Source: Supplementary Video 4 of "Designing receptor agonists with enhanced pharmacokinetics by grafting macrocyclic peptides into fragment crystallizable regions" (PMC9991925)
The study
The authors insert the sequence of a Met-binding macrocyclic peptide (aMD4) into surface loops of the human IgG1 Fc fragment, and test how the resulting proteins behave towards the receptor Met. Fc is a two-chain protein, so each molecule carries two copies of the peptide.

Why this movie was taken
It is part of a set looking at single molecules of the Fc protein, the Met ectodomain, and the two together. The sample is purified protein, with no cells: human Met ectodomain (a Sema domain plus a stalk of IPT domains) mixed with Fc(aMD4)B3 (peptide in loop B3), crosslinked with BS3, and separated by size exclusion chromatography to take a fraction assigned as two Met to one Fc. It is imaged by tapping-mode high-speed atomic force microscopy on silane-treated mica, in buffer at room temperature. Colour is height, black (low) to white (high); there is no fluorescent label. Single panel, printed clock 0.0 to 26.4 s, 89 frames, about 0.3 s apart. Scale bar 20 nm. No domains are labelled in the frames.

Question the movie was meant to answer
What shape does the complex have, how are its parts arranged, and does this change over time?

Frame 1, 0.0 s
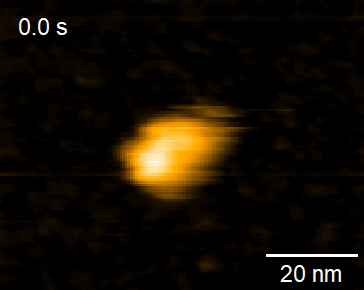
The system is an engineered receptor assembly: one Fc whose two chains each display a Met-binding aMD4 loop, crosslinked to what chromatography suggests are two Met ectodomains. In cells, HGF activates Met by bringing receptors together so that their intracellular kinases phosphorylate each other. Each ectodomain has a globular, propeller-shaped Sema domain that contributes to ligand binding, followed by a stalk of IPT domains leading toward the membrane. A two-chain Fc with a binding loop on each chain could substitute for the natural ligand by holding two receptors at a set spacing. With no membrane or kinases here, the movie can probe only geometry and flexibility. BS3 links nearby amines, mainly lysines, so it should keep partners from separating while leaving unlinked parts free to swing.

At this moment the complex lies compact on the mica, as one continuous mass roughly 28 by 20 nm, widened somewhat by the tip. That is larger than expected for a lone Fc, so it fits a multi-protein assembly. One tall, off-centre lobe continues into a lower ridge, with still lower protein around it; the lobe could be a Sema domain, Fc or overlapping parts. Broken streaks along one edge probably come from a loosely held segment moving during the scan, perhaps a stalk, though tip drag could also produce them.

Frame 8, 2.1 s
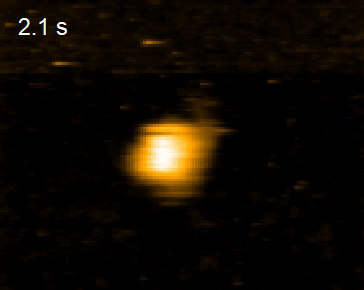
The complex draws itself in over these two seconds, showing that its parts can still rearrange despite the crosslinks. At 0.3 s the tall region resolves into two peaks about 5 nm apart, then one comes to dominate. By 2.1 s the main body is shorter and rounder, roughly 22 by 18 nm, with a taller centre. A smaller footprint with more height suggests that domains have rolled or stacked over one another rather than left, as no detached piece of comparable size appears nearby. Thermal motion, probably helped by tip taps and changing mica contacts, could drive this, although the unsteady height baseline makes the exact rise uncertain.

A faint, low strand now reaches several nanometres beyond the body, near the edge that was streaky at the start. It could be an IPT stalk swinging free, but its broken outline means tip drag remains possible. The two peaks are too close and changeable to assign as two Sema domains.

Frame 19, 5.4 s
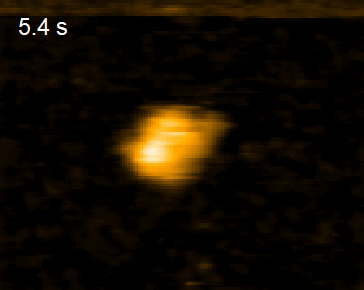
The complex partly undoes its earlier stacking but does not stretch back out, so its domains restack reversibly within a body that stays shortened. One tall peak dominates until 3.3 s. By 3.6 s it has given way to lower lobes spread along the body, the outermost about 8 nm apart, and two lobes persist at 4.2 s. The body stays about 21 to 24 nm long throughout, against roughly 26 nm at the start by the same measure. One lobe dominates at 4.8 s, then at 5.1 s two tall peaks stand side by side, about 6 nm apart, the clearest two-lobed moment so far. By 5.4 s both are lower and one leads into a ridge. Domains probably roll or tilt against each other on the mica while the crosslinks and the aMD4–Met contacts hold them together; the tip may help push them.

The strand keeps returning at the same corner, streaky in most scans but a solid short arm by 5.4 s. That recurrence favours a tethered, mobile part of the complex over random tip drag alone. An IPT stalk that intermittently settles on the mica is plausible, but an edge of Fc would also fit, and two separate Met molecules still cannot be distinguished.

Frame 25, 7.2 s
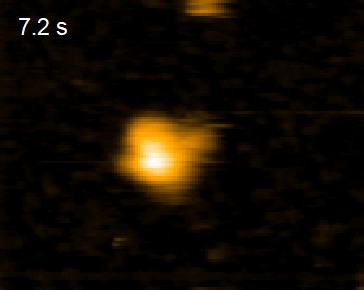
The complex opens into a three-part outline, with a tall core and two lower extensions, while its upper domains regroup. Two raised lobes, about 6 nm apart, share the core at 5.7 and 6.0 s. By 6.3 s one lobe dominates again, and it still does at 7.2 s, with a lower shoulder beside it. This repeat of the earlier switch supports domains rocking between a few arrangements within about 0.3 s, rather than progressive unfolding or separation, although tip taps may help drive it.

The familiar arm changes shape from scan to scan, but a notch now often sets it apart from the core. On another side, low protein that had fringed the body in several earlier scans stands out at 5.7 s as a second, lower extension, and it persists with varying length. Two flexible extensions would suit two IPT stalks leaving a core of Sema domains and Fc, but one could equally be Fc or part of a single bent Met. The crosslinked 2:1 arrangement is therefore plausible but still not resolved.

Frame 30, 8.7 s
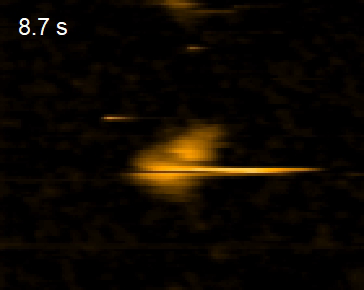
The complex keeps its three-part outline for about a second, then abruptly loses its tall core between 8.4 and 8.7 s. Until then its upper domains keep rocking: one lobe dominates, a second briefly rises beside it at 7.8 and 8.4 s, and the familiar arm changes from a streaky edge to a firmer projection by 8.1 s.

At 8.7 s only lower protein remains, as an oblique ridge running into the arm plus the second, lower extension, while the flank opposite the arm is missing. A tall domain, perhaps a Sema, may have tipped off the others, or an incompletely crosslinked part may have left the surface. The long bright streak through the body suggests protein being dragged or briefly held by the tip, or a tip-tracking failure, so some of the lost height may not be real. No comparable detached piece lies nearby. The tall core's return would favour a transient disturbance; its lasting absence would favour loss or collapse.

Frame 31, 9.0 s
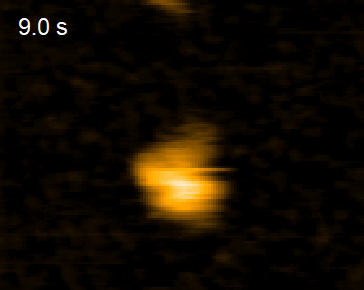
The complex regains a tall core within a single 0.3 s scan, but in a new place and a new arrangement, so no bulky part has left for good yet the old layout is not restored. Measured against the neighbouring particle, the tallest protein lies about 6 nm from where it stood at 8.4 s, and the whole outline has moved by about as much. The flank vacated at 8.7 s stays largely empty, and tall protein now stands where the second, lower extension used to be. The two outlines overlap by only about half, and sliding one over the other does not make them match, so the parts have been rearranged as well as carried along the mica.

The body probably lost part of its hold on the mica, swung over while its parts stayed linked, and settled again. The long streak during the loss, and a shorter one at about the same level now, make a push from the tip the likeliest trigger, though no frame shows the force itself. The arm remains attached beyond a notch, lying lower than at 8.7 s, and it moved less than the core, so it could have served as a pivot. Sema, stalk and Fc remain unassignable.

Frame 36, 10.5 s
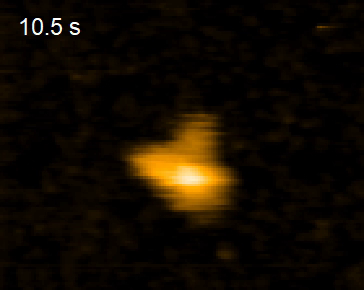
The complex stays in the position and layout it took up after 8.7 s, so the disturbance left a lasting rearrangement, and it refolds and reopens its arm from this new base. Over five scans its centre keeps the same distance from the neighbouring particle to within about 1.5 nm. At 9.3 s the arm shortens to a stub while the core becomes a broad, curved ridge with more than one high point, as if the arm had folded against or onto it. The arm extends again by 9.6 s and is longest and clearest at 9.9 s. A shallow dip partly separates it from the core at 10.2 s, consistent with a flexible joint.

By 10.2 to 10.5 s the core has narrowed to a slanting ridge with one peak, tapering at one end, with a lower shelf on the flank away from the arm. The arm looks rounded, about 7 to 11 nm wide. That need not rule out a stalk: in the companion movie of Met alone, a low, bending tail leaves a tall head, and it appears 4 to 8 nm wide and sometimes curls into a rounded end. The arm is mostly at the top of that range or just beyond it, so an IPT stalk is plausible and Fc or a small globular part is not excluded. Two Met molecules are still not resolved.

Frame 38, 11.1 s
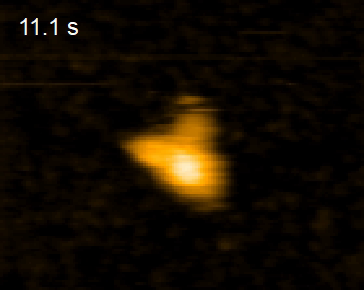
The complex stays anchored and keeps its overall layout, while its mobile parts shift around a persistent core. A small neighbouring particle moves across the field by about the same amount as the core, so the apparent translation is mostly drift and the remaining changes are internal.

At 10.8 s the high ground splits into the main peak and a second narrow crest along the tapered ridge. By 11.1 s it has merged into one broader, rounded peak, with the ridge still attached. This is another brief regrouping, probably domains rocking or tilting, with the tip possibly contributing.

The arm reaches farther from the core even after allowing for drift, but its outer end is ragged at 10.8 s and broken by a dark gap at 11.1 s. The base looks solid in both scans, so a settled base with a looser end is plausible and would suit a jointed IPT stalk. A tracking fault in those scan lines could also make the gap, so Fc is not excluded.

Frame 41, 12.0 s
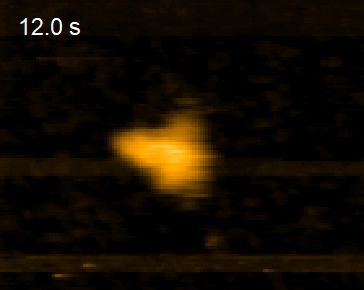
The complex redistributes height around its joint again, ending flatter and more evenly three-lobed. At 11.4 s the rounded peak narrows to a slanting crest running into the tapered ridge; at 11.7 s it broadens into a tall, multi-crested mass nearer the arm. By 12.0 s most of that height has gone, leaving a blunt, thicker ridge, a short arm and a rounded lobe meeting at a low centre. Domains have probably tilted from a stacked arrangement down towards the mica, though stepped baselines make the height loss uncertain and one scan cannot show that it lasts.

The arm looks continuous at 11.4 s, then shortens, while a faint patch beyond its end recurs at nearly the same place relative to the neighbouring particle. This recurrence makes a one-off tracking fault less likely. A stalk end pinned to mica through a poorly tracked, mobile link would fit, as would a separate adsorbed fragment. The three lobes still cannot be assigned to two Met and one Fc.

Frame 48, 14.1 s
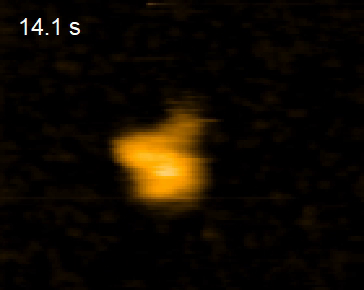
The complex keeps its three-part layout for two seconds while height moves between its two larger parts, the ridge and the rounded lobe. The flattening at 12.0 s did not last: by 12.3 s tall protein stands over the rounded lobe, and at 12.6 s the highest point has moved into the ridge. Height returns to the centre by 13.2 s. At 13.8 s each part carries its own peak, about two-fifths of the body's width apart, before the rounded lobe's side dominates at 14.1 s. Two bulky domains tilting about a shared joint would fit. They could be two Sema domains, or one Sema and Fc, and tip taps may drive some of the rocking.

The arm stays lowest throughout and is narrower at 14.1 s. Its faint outer end joins the base at 12.3 and 13.5 s, which favours a tethered, mobile segment over a separate fragment. That again suits a flexible IPT stalk, without excluding Fc.

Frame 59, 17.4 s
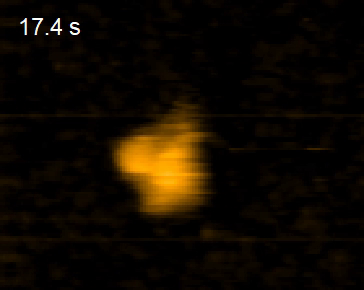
The complex alternates between a stacked and a flatter form without changing its three-part layout, so its parts seem to revisit a few arrangements rather than come apart. At 14.7 s the centre drops, leaving the ridge highest, while the arm broadens. Tall protein returns over the centre by 15.3 s, and at 16.2 s the paired peaks, about 6.5 nm apart, nearly repeat an earlier arrangement. By 16.8 s the flatter form with a broad arm is back, and at 17.1 s ridge, arm and rounded lobe lie as three distinct lobes, the clearest view so far of three bulky parts. Bulky domains probably tip off and back onto one another about crosslinked joints, perhaps helped by the tip.

At 17.4 s the core is still low, but the arm has become ragged and less distinct, so it can change independently of the core. The ridge is now a blunt lobe, set off by a shallow groove from a band joining arm, centre and rounded lobe. A Sema domain settling beside the rest would fit, but so would Fc. The arm is about 8.5 nm wide at its clearest, only slightly broader than the stalk of Met imaged alone (4 to 8 nm), so its breadth does not decide between stalk, Fc and another part.

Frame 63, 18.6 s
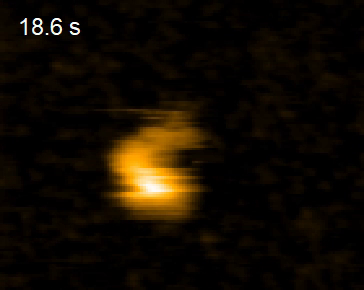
The complex opens from a filled three-lobed body into a curved, C-shaped chain, exposing a connection that its stacked domains had hidden. At 17.7 s the groove beside the ridge lobe fills as protein rises over the centre. By 18.0 s the tallest protein lies toward the rounded lobe, and a cleft begins between that lobe and the arm. The cleft is clear at 18.3 s and nearly reaches mica level at its outer end by 18.6 s. Over the same second the tallest protein moves about 4 nm relative to the neighbouring particle, away from the cleft, and the outer notch between ridge and rounded lobe starts to fill. The rounded lobe has therefore probably swung under the ridge, which opens the cleft. A long streak through that lobe at 18.0 s, as at 8.7 s when the body last shifted, makes a push from the tip a likely trigger.

The arm now connects mainly through the ridge lobe, so the direct band from arm to centre seen at 17.4 s was probably overlap or temporary contact. Bulky parts joined in series would suit Met–Fc–Met, but a tall head leading into a lower, curved arm also resembles Met imaged alone, so a bent Met beside Fc could look similar. The arm is broad at its base and ragged at its end, as the stalk of Met alone often is, but its identity remains open.

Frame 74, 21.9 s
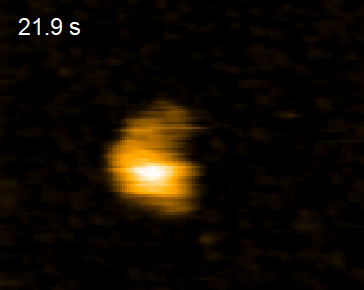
The complex holds the open C-shape for most of these three seconds and closes it only briefly, so the opening at 18.6 s is an arrangement it keeps and revisits rather than the start of separation. By 19.2 s the central domains have spread into a broad, flatter-topped core beside a shallower cleft, which is deep again at 19.5 and 19.8 s. It largely fills around a compact, tall core at 20.4 s, is fully open again at 21.0 and 21.3 s, and fills for a scan at 21.6 s. By 21.9 s low, streaky protein still fills part of it, and the highest point lies about 4 nm nearer the arm than at 18.6 s, judged against the stationary neighbouring particle.

The arm stays joined through the ridge side throughout, which strengthens the idea of a persistent hinge there. It is a smooth, rounded lobe at 19.2 s, narrows to a neck with a small end knob at 21.0 s, and is ragged in most other scans, probably because it settles on mica only briefly, though the tip may disturb it. The tail of Met imaged alone shows the same range of shapes, ragged, smooth or curled to a rounded end, so this behaviour suits an IPT stalk. A flexible Met–Fc–Met chain remains plausible, but two Met molecules are still not distinguishable.

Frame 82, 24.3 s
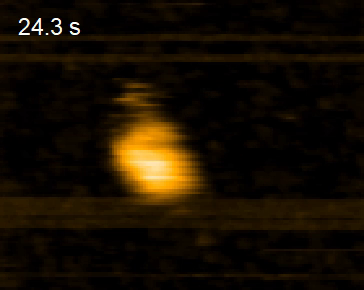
The complex opens its cleft once more, then closes it step by step over the next 1.5 s and ends as a compact oval with a loose tail, again without parts separating. At 22.2 s the cleft is open and the arm is a smooth lobe. At 22.5 s the tall core drops for one scan, so that arm, ridge and rounded lobe lie almost level around the cleft; this brief flattening shows that the C is a bend in the chain itself, not just a tall head hiding the rest. Tall protein is back, toward the rounded lobe, at 22.8 s, and the cleft is much shallower by 23.1 s. At 23.4 s two limbs meet in a V on the ridge side, further supporting a hinge there, although a missing lower flank suggests tip disturbance. The flank is back by 23.7 s, when the cleft has almost gone.

At 24.3 s the arm's bulky part has probably folded against the core, while low, ragged protein reaches beyond it, toward the ridge side. The neighbouring particle has barely moved, so drift does not explain this. A bulky segment carrying a thinner, mobile end could be part of Met with its IPT stalk. Alternatively, the whole arm may have swung while poorly tracked, so Fc and the second Met remain unassigned.

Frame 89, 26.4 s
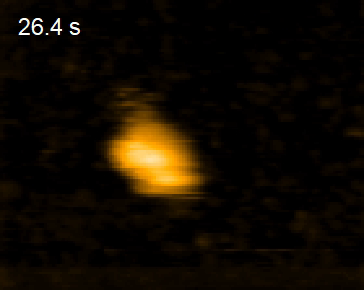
The complex stays mostly closed to the end of the movie, while its bulky domains flatten and restack within the core. A tall centre is still present at 24.6 s; by 24.9 s it has dropped, leaving a low ridge and rounded lobe joined side by side with peaks about 8.5 nm apart. Height returns over the centre by 25.5 s and forms a long, tall crest at 26.1 s. At 26.4 s it divides into two unequal peaks about 5 nm apart, the lower on the rounded-lobe side. Bulky domains are probably still tipping on and off one another about tethered joints, perhaps with help from the tip.

The thin tail recurs beside the folded arm throughout, varying in length and joined by a narrow neck at 26.1 s. This recurrence favours a mobile end on a bulkier segment over one poorly tracked swing of the whole arm, and suits an IPT stalk. The movie therefore shows a flexible, multipart complex that rearranges repeatedly without visibly coming apart. Its outline is compatible with Met–Fc–Met, but does not by itself establish two Met molecules or identify the Fc.

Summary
An engineered Fc, with an aMD4 loop on each chain, is designed to bind two Met ectodomains. In cells, such bridging could bring receptors' kinases together, as HGF does; this cell-free movie can show only the assembly's geometry and flexibility. BS3 crosslinks probably keep the partners together while unlinked domains move.

The complex begins as an elongated mass (0.0 s), shortens by 2.1 s, and shows a tall core with lower extensions by 5.7–7.2 s. Its core vanishes at 8.7 s and reappears at 9.0 s about 6 nm away, in a new ridge, arm and rounded-lobe layout that lasts. Height then shifts repeatedly between ridge, centre and rounded lobe. A second lasting shift at 18.0–18.9 s opens a C-shaped chain, which closes briefly and reopens until 22.5 s, then closes by 23.7 s. From 24.3 to 26.4 s the complex stays mostly closed, with a thin tail. Long streaks cross the complex only at 8.7 and 18.0 s, so the tip probably helped trigger both large shifts; smaller restacking continues without such streaks. No part visibly separates for good.

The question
The movie answers this partly. The complex has no single outline: it alternates between a compact mass (2.1, 26.4 s), a ridged core with a lower arm (11.1 s), three flat lobes (17.1 s) and an open C (18.6, 22.5 s). Its bulky parts appear joined in a chain with a hinge on the ridge side. Its typical footprint, about 260 nm², exceeds one Fc (about 80) plus one Met (about 130) in the companion movies and falls short of two Met plus Fc laid side by side. That fits a 2:1 complex with overlapping parts, though tips may differ between movies. Unlabelled, overlapping domains leave Sema, stalk and Fc unassigned, and two Met molecules are never resolved, so the 2:1 composition still rests mainly on chromatography.

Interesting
1. The two lasting rearrangements (8.7–9.0 and 18.0–18.9 s) both coincide with a long streak, whereas restacking in place does not need one. Large shifts may be tip-driven and restacking partly thermal. Confidence is moderate for the first and low for the second. In another system, HS-AFM imaging disrupted even streptavidin–biotin binding (PMC7496922). Imaging at several tapping forces, with and without BS3, would separate these motions.

2. The arm switches between rounded and ragged forms, as the low tail of Met imaged alone does, and is only slightly broader. An IPT stalk is plausible, and the Met stalk is known to be flexible: IPT3 and IPT4 were unresolved in HGF-bound Met (PMC8249616). However, a related peptide, aMD5, needs IPT3–IPT4 to bind Met (PMC6220203). If aMD4 did too, Fc would hold the stalks and the outer lobes could be Sema domains. Confidence is low to moderate. Complexes made with truncated Met, or a bulky tag at the stalk's end, would test this.

3. One lower, mobile arm dominates, although Fc is nominally symmetric. The two Met copies may adsorb or crosslink unequally, or one may be missing. Confidence is low. Crosslinking mass spectrometry, mass photometry of the fraction and negative-stain EM would distinguish these.

